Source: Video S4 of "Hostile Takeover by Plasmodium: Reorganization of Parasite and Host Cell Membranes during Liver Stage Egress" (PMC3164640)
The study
The malaria parasite Plasmodium berghei grows inside a vacuole in a liver cell and produces many merozoites, which leave the liver in membrane-surrounded packets called merosomes. The authors label parasite and host membranes with fluorescent markers and film infected HepG2 cells (a human liver cell line) late in infection, to ask where the merosome membrane comes from.

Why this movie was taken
It follows a host cell membrane marker in a living infected cell. HepG2 cells were transfected with pDisplay-mCherry (red: mCherry with a secretion signal and a transmembrane domain, designed to sit in the host cell plasma membrane) and infected with P. berghei-GFP (green: GFP in the parasite cytoplasm). Single panel, two colours merged, confocal line scanning at 37°C. Imaging began at 62 hours post infection or later; the printed clock runs from 0.00 to 6.79 h over 23 frames (the methods give one image every 10-20 min). Scale bar 10 µm.

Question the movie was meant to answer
Where is the host membrane marker during the late liver stage, and does its distribution, or that of the parasite signal, change over time?

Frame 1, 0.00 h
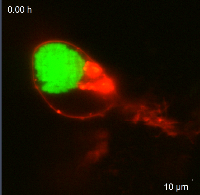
A single HepG2 liver cell houses a *P. berghei* liver-stage parasite. After invasion the parasite grows inside a vacuole bounded by the parasitophorous vacuole membrane (PVM), replicates its nuclei many times, then divides its cytoplasm into merozoites. From other work, the PVM later breaks down, merozoites mix with host cytoplasm, and the dying cell detaches and buds merosomes. Here GFP reports parasite cytoplasm, while pDisplay-mCherry travels through the host secretory pathway to the plasma membrane. The experiment asks whether that host membrane stays around the parasites, and so could supply the merosome's coat.

At this moment the parasite is large but still confined: its GFP forms one compact mass with a finely lobed, notched edge, consistent with a schizont that is dividing or already packed with merozoites. The PVM is unlabelled, so its integrity can only be inferred from this confinement. The host plasma membrane is a thin, continuous mCherry line around the whole cell, with no comparable ring hugging the parasite. Much brighter mCherry beside the parasite is probably marker held in displaced ER and Golgi. The unlabelled space is probably host cytoplasm or nucleus. The cell body looks rounded, and the fibrous mCherry-positive material beyond its tapered end may be its retraction fibres or a neighbour's processes.

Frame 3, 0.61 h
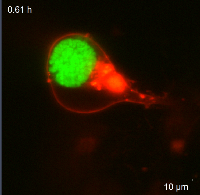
The host cell is probably losing its grip on the dish while the parasite stays confined. Its plasma membrane now runs without a break into a narrow neck ending in short mCherry-positive fibres, so the fibrous material seen earlier most likely belongs to this cell as a retracting, still-anchored process rather than to a neighbour. The body has shifted toward that anchor, as if the process were shortening, although a change in focal plane could contribute.

The parasite's GFP mass is rounder and more evenly granular, which fits merozoites becoming individually resolved, and it sits slightly further from the host membrane. A faint GFP haze in that gap could be an early leak through the PVM, but out-of-focus parasite would look the same; no merozoites have dispersed. The internal mCherry pool, probably ER and Golgi, has consolidated into a smooth round body and coarser clumps, perhaps as these organelles swell or collapse. The marker still outlines the whole cell, with no distinct ring at the parasite.

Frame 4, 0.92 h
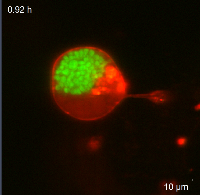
The vacuole around the parasites has very probably failed within the last 18 minutes, while the plasma membrane still holds everything in. mCherry now evenly fills the previously dark host space, rising about threefold, and in the same frame it roughly doubles inside the parasite mass, where it forms a mesh between GFP bodies that exclude it. Host marker has therefore reached the merozoites, which an intact PVM should prevent: in other work, host cytosolic GFP enters the vacuole only when the PVM ruptures (PMC4364735). Out-of-focus marker could add haze but would not make a mesh. A transmembrane marker should not spread this evenly, so mCherry was probably cleaved from its anchor or released from failing ER and Golgi; nothing here reports which.

GFP now resolves into many small round bodies, probably single merozoites, and the organelle pool has broken into clumps. The merozoites stay packed, so opening the PVM does not scatter them at once.

The cell has rounded up abruptly and its neck has thinned to a tether ending in an anchored tuft, supporting progressive detachment. The surface marker is about half brighter along the parasite's side, perhaps because the retracting membrane is gathered into less area, and forms a continuous outer boundary, the one most likely to become a merosome's coat.

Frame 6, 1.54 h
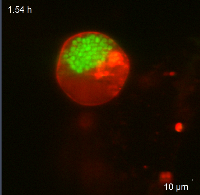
The host cell has probably lost the tether that held it. The tether fades and is no longer seen, and the pointed corner it pulled on has relaxed into a nearly spherical outline, as expected when tension is lost. The tether could simply have left the focal plane, but the relaxed corner favours release or breakage of this attachment, though contacts outside the section may remain. In other work, infected cells detach once merozoites have formed and the PVM has ruptured (PMC4364735), the order this cell seems to follow.

The parasites remain clustered as distinct bodies, probably merozoites, with an irregular edge. Diffuse mCherry still lies between them and has kept its level, which argues against a passing focus effect and supports lasting mixing with host contents. The smaller GFP area may only be a different optical section through a turning or rising cell. Since the PVM no longer seems to seal them off, their failure to enter the large open space points to crowding, adhesion, PVM remnants or a separate host compartment.

The plasma membrane marker still encloses the whole cell without a visible break and is brightest beside the parasites. No merosome has budded.

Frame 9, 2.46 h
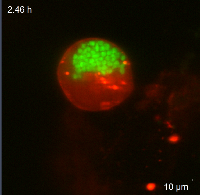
The host plasma membrane is losing its marker while the loosely held parasites begin to stray at their margins. Along the flank beside the parasites the mCherry rim falls by about a third, yet the diffuse mCherry inside falls by less than a tenth. Bleaching should have dimmed both, so the marker is probably being removed from the membrane, cleaved off or drawn into the small mCherry bodies now lying near the surface, although a less favourable optical section could contribute. The rim still encloses everything.

The large mCherry-rich ER and Golgi clump persists through most of the interval, then shrinks to a few small bodies, with merozoite-like bodies in part of its former place. A turn of the cell could have carried it out of section, so fragmentation is not certain.

A GFP-positive body lies against the host membrane at 1.85 h, apart from the main cluster, and is fainter at 2.15 h; now a small group protrudes from the cluster's edge. This fits merozoites freed from their vacuole, although most remain packed together and the open space stays empty of them. The cell keeps its size, and no merosome has budded.

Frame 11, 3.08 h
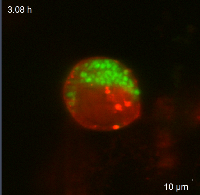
The parasites are spreading out of their packed cluster into the host cell's periphery, as expected once no PVM holds them together. Single merozoite-sized bodies line up just beneath the host membrane on one flank and are still there, though blurred, at the end, while the opposite edge of the cluster extends along the membrane. The main mass has opened up, with wider gaps of diffuse mCherry between its bodies. Dispersal thus lags well behind the first mixing of host contents with the parasites. Some blurring and dimming of GFP may be focus.

The large central space still excludes them, and its edge against the parasites is smooth. Parasites passing around it rather than into it favours a distinct obstacle, perhaps the host nucleus or a swollen vacuole.

mCherry-rich remnants, probably of ER and Golgi, persist as a few coarse clumps. Beads of marker dot the surface, and the rim between them keeps weakening beside the parasites, faster than the diffuse interior. The plasma membrane still encloses everything, with no budding or parasite escape.

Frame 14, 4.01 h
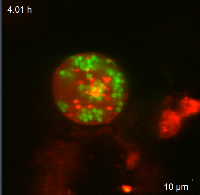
The merozoites have now spread throughout the host cell. Single bodies first line nearly the whole periphery, skirting the central space; later, groups also appear in the cell's interior among mCherry-positive organelle fragments. A parasite-free area persists on one flank, so the probable nucleus or vacuole may have shifted, or the section may now pass beside it. Neighbouring cell material sharpening into view supports some focal change, but focus alone would not explain the stepwise peripheral spread.

A large organelle clump is back in section at 3.39 h, so the ER and Golgi had not fully dispersed earlier. GFP and mCherry overlap centrally, most likely because merozoites lie against or over these remnants rather than because they acquired the marker.

The plasma membrane still contains everything, but its marker has largely changed from a continuous line to beads. At 3.39 h bright mCherry grains dot the whole margin, and by now the line between grains is no brighter than the diffuse interior, which has kept its level. The dying cell is therefore probably losing marker from its surface, through cleavage or clustering, although optical section still matters. No merosome has budded.

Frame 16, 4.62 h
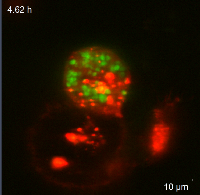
The merozoites keep mixing with the contents of the dying host cell. By mid-interval they occupy the flank that was still empty, so whatever excluded them there, perhaps the nucleus or a vacuole, has moved, collapsed or left the section. They then appear as smaller, scattered groups among many mCherry-positive ER and Golgi remnants. The lower GFP content and narrower cell profile could reflect shrinkage, but a shifted optical section is as likely; no parasites are seen outside.

A neighbouring cell without visible parasites now provides a useful comparison: its marker lies in a faint surface rim and compact, probably Golgi-rich organelles, with a dark interior. The infected cell's diffuse mCherry is therefore probably pathological. Even this weakly labelled neighbour has a rim that stands out from its interior, whereas the infected cell's edge does not, although it was a bright line earlier.

The infected cell also narrows to a pointed, mCherry-rich corner against this neighbour, so it may be tethered there by a contact that the loss of the earlier tether left in place. Its plasma membrane shows no clear break and no merosome bud.

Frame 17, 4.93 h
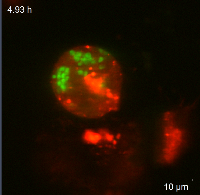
The infected cell has probably rolled or risen rather than changed greatly inside. Its rounder, larger profile argues against much real shrinkage at 4.62 h, and the neighbour's surface rim and one of its organelles fade from view together, so the optical section has shifted.

The merozoites, now sharply resolved, sit in two tight groups near the plasma membrane with a few strays. They are free of a single compact vacuole but not evenly mixed, and probably move as clumps. A broad parasite-free region is visible again, so my suggestion that the excluding structure had moved or collapsed now looks less likely than a change of section. This region holds diffuse mCherry and a faint GFP haze, which could be leaked parasite protein or merozoites out of focus.

ER and Golgi remnants appear as one large clump with a trail toward the blunted corner, where attachment may be easing. The cell's edge remains unbroken, but away from that trail it is marked only by a faint mCherry line with scattered grains, about as bright as the interior. No merosome has budded.

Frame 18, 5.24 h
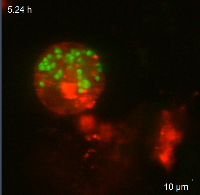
The merozoites are now separating from one another and mixing more freely inside the host cell. The two tight groups of 4.93 h have opened into single bodies and small clusters across more than half the cell, with diffuse mCherry between them. My suggestion that they move as clumps therefore holds only in part. A dim, parasite-free region persists on one flank, so something, perhaps the nucleus or a vacuole, may still exclude them.

Beside the organelle block, one GFP body about twice the usual merozoite width lies against a normal-sized one. It could be unseparated merozoites, residual parasite cytoplasm or an overlap.

The host cell has shifted away from its neighbours, and its pointed corner has given way to a nearly circular outline, so attachment has weakened. Release is not certain, because two rounded, parasite-free mCherry bodies lie end to end just where the corner was; they may be remains of this attachment, blebs or neighbour organelles. Streaked mCherry near the cell's edge suggests movement during line scanning, as in a loose cell or one with mobile contents.

ER and Golgi remnants remain as a compact block with fragments. The faint, grainy margin still encloses all visible parasites, with no merosome bud.

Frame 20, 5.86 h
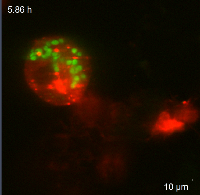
The merozoites keep changing places inside the dying but still enclosed host cell, as expected once no vacuole holds them in position. They first gather in loose groups across the cell, then form two bands along its upper and neighbour-side flanks. The ER and Golgi block stays roughly where it was, so rolling of the whole cell alone would not explain this, although the optical section may have shifted. A dim, parasite-free region persists but now extends higher on its flank, suggesting a movable obstacle, perhaps the nucleus or a vacuole. The oversized GFP body and its small partner are still beside the block at 5.55 h, then are no longer recognisable.

The organelle block has become ragged, with more fragments near the surface and among the parasites, consistent with continuing breakdown. One mCherry body ringed by merozoites fits close contact rather than marker uptake.

The host cell stays rounded and moves only slightly farther from its neighbour. The two outside bodies give way to mCherry haze that touches the cell where its corner was, on that side only. This could be an out-of-focus neighbour or material still linking the cell below the section, so complete detachment is not shown. The surface marker is barely distinguishable from the interior, yet no parasite escape or merosome bud is visible.

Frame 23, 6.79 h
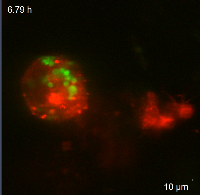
The merozoites are still being rearranged inside the dead or dying host cell, and the movie ends with them enclosed. They first spread through the upper half and into the dim flank, then small groups appear beyond the organelle block at the opposite pole. Finally most in-focus bodies lie in an arc beside that block, leaving the flank nearly empty. Such back-and-forth fits loose parasites in a turning cell, seen in changing sections. The dim region probably holds a real obstacle that merozoites pass above or below.

The GFP body about twice the usual width, with a small one against it, returns beside the block at 6.17 h and again at the end. A pair that keeps its arrangement for about 1.5 h is one lasting structure, perhaps unseparated merozoites or residual parasite cytoplasm, rather than a chance overlap. The ER and Golgi block condenses into a rounder ball, and mCherry haze still touches the cell on the side of its former corner.

The surface marker has not recovered. A faint edge shows along the dim flank, but it is no brighter than the interior and weaker than at the start; elsewhere marker at the margin is mostly beads. The cell stays closed, so membrane persists even where its marker has been largely lost. The marker forms no ring around parasites. This is compatible with a host membrane coat for merosomes, but no budding was filmed.

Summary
A *P. berghei* liver-stage parasite grows inside a PVM-bounded vacuole and divides into merozoites. From other work, these then mix with host cytoplasm and leave in merosomes. At 0.00 h the parasite's GFP forms one compact mass, and pDisplay-mCherry marks the host plasma membrane and a bright internal pool, probably ER and Golgi. Between 0.61 and 0.92 h the cell rounds up, GFP resolves into merozoite-like bodies, and mCherry floods both the dark host space and the gaps between those bodies. Host contents have thus reached the parasites, so the unlabelled PVM has very probably failed. The tether fades by 1.54 h, but a corner at 4.62-4.93 h and haze at the same site to the end leave complete detachment unproven. Merozoites stay clustered until about 2.46 h, spread along the periphery by 3.08 h and throughout the cell by 4.01 h. Meanwhile the plasma membrane loses its continuous marker. Until 6.79 h merozoites keep changing places among organelle fragments, partly because the optical section shifts. No parasite escape or merosome budding is seen.

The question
The host marker starts as a continuous line in the plasma membrane around the whole infected cell, plus internal organelles, and this distribution changes. At 0.92 h part of it becomes diffuse inside, while the surface line is still strong beside the parasites until 1.54 h. The line there then falls by about a third by 2.46 h, although the diffuse signal falls by less than a tenth. By 3.39 h the margin is beaded, and by 4.01 h it is no brighter than the interior; it does not recover by 6.79 h. Bleaching does not explain this, so the marker is probably cleaved, clustered or removed, although section changes contribute. In a companion movie, another host surface protein likewise becomes granular as the cell detaches. The marker never rings the parasite mass or single merozoites. The parasite signal changes from one mass (0.00 h) to clustered bodies (0.92 h) to dispersed bodies (4.01 h). All stay inside one closed outline, so the host membrane could coat merosomes even after losing marker proteins, but without budding this is not shown directly.

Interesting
1. Host mCherry enters the parasite mass by 0.92 h, about two hours before merozoites clearly disperse. The PVM therefore seems to open well before the parasites scatter. I am fairly sure of the order, but not of what holds them together or how the marker became diffuse. Filming a PVM marker with a separate ER-lumen reporter, and blotting for cleaved mCherry, would test this.

2. Merozoites skirt a smooth-edged region at 3.08 h, and a parasite-free area recurs at 4.93 and 6.79 h. It could be the host nucleus or a swollen vacuole that hinders mixing. I am fairly sure an obstacle exists at 3.08 h, but less sure it is the same one later. A DNA dye and z-stacks would identify it.

3. One GFP body about twice the usual width, with a small one against it, is seen at 5.24, 5.55, 6.17 and 6.79 h. Its persistence makes a chance overlap unlikely; it could be unseparated merozoites or residual parasite cytoplasm. A merozoite-surface marker with a DNA dye, or correlative electron microscopy, would distinguish these.

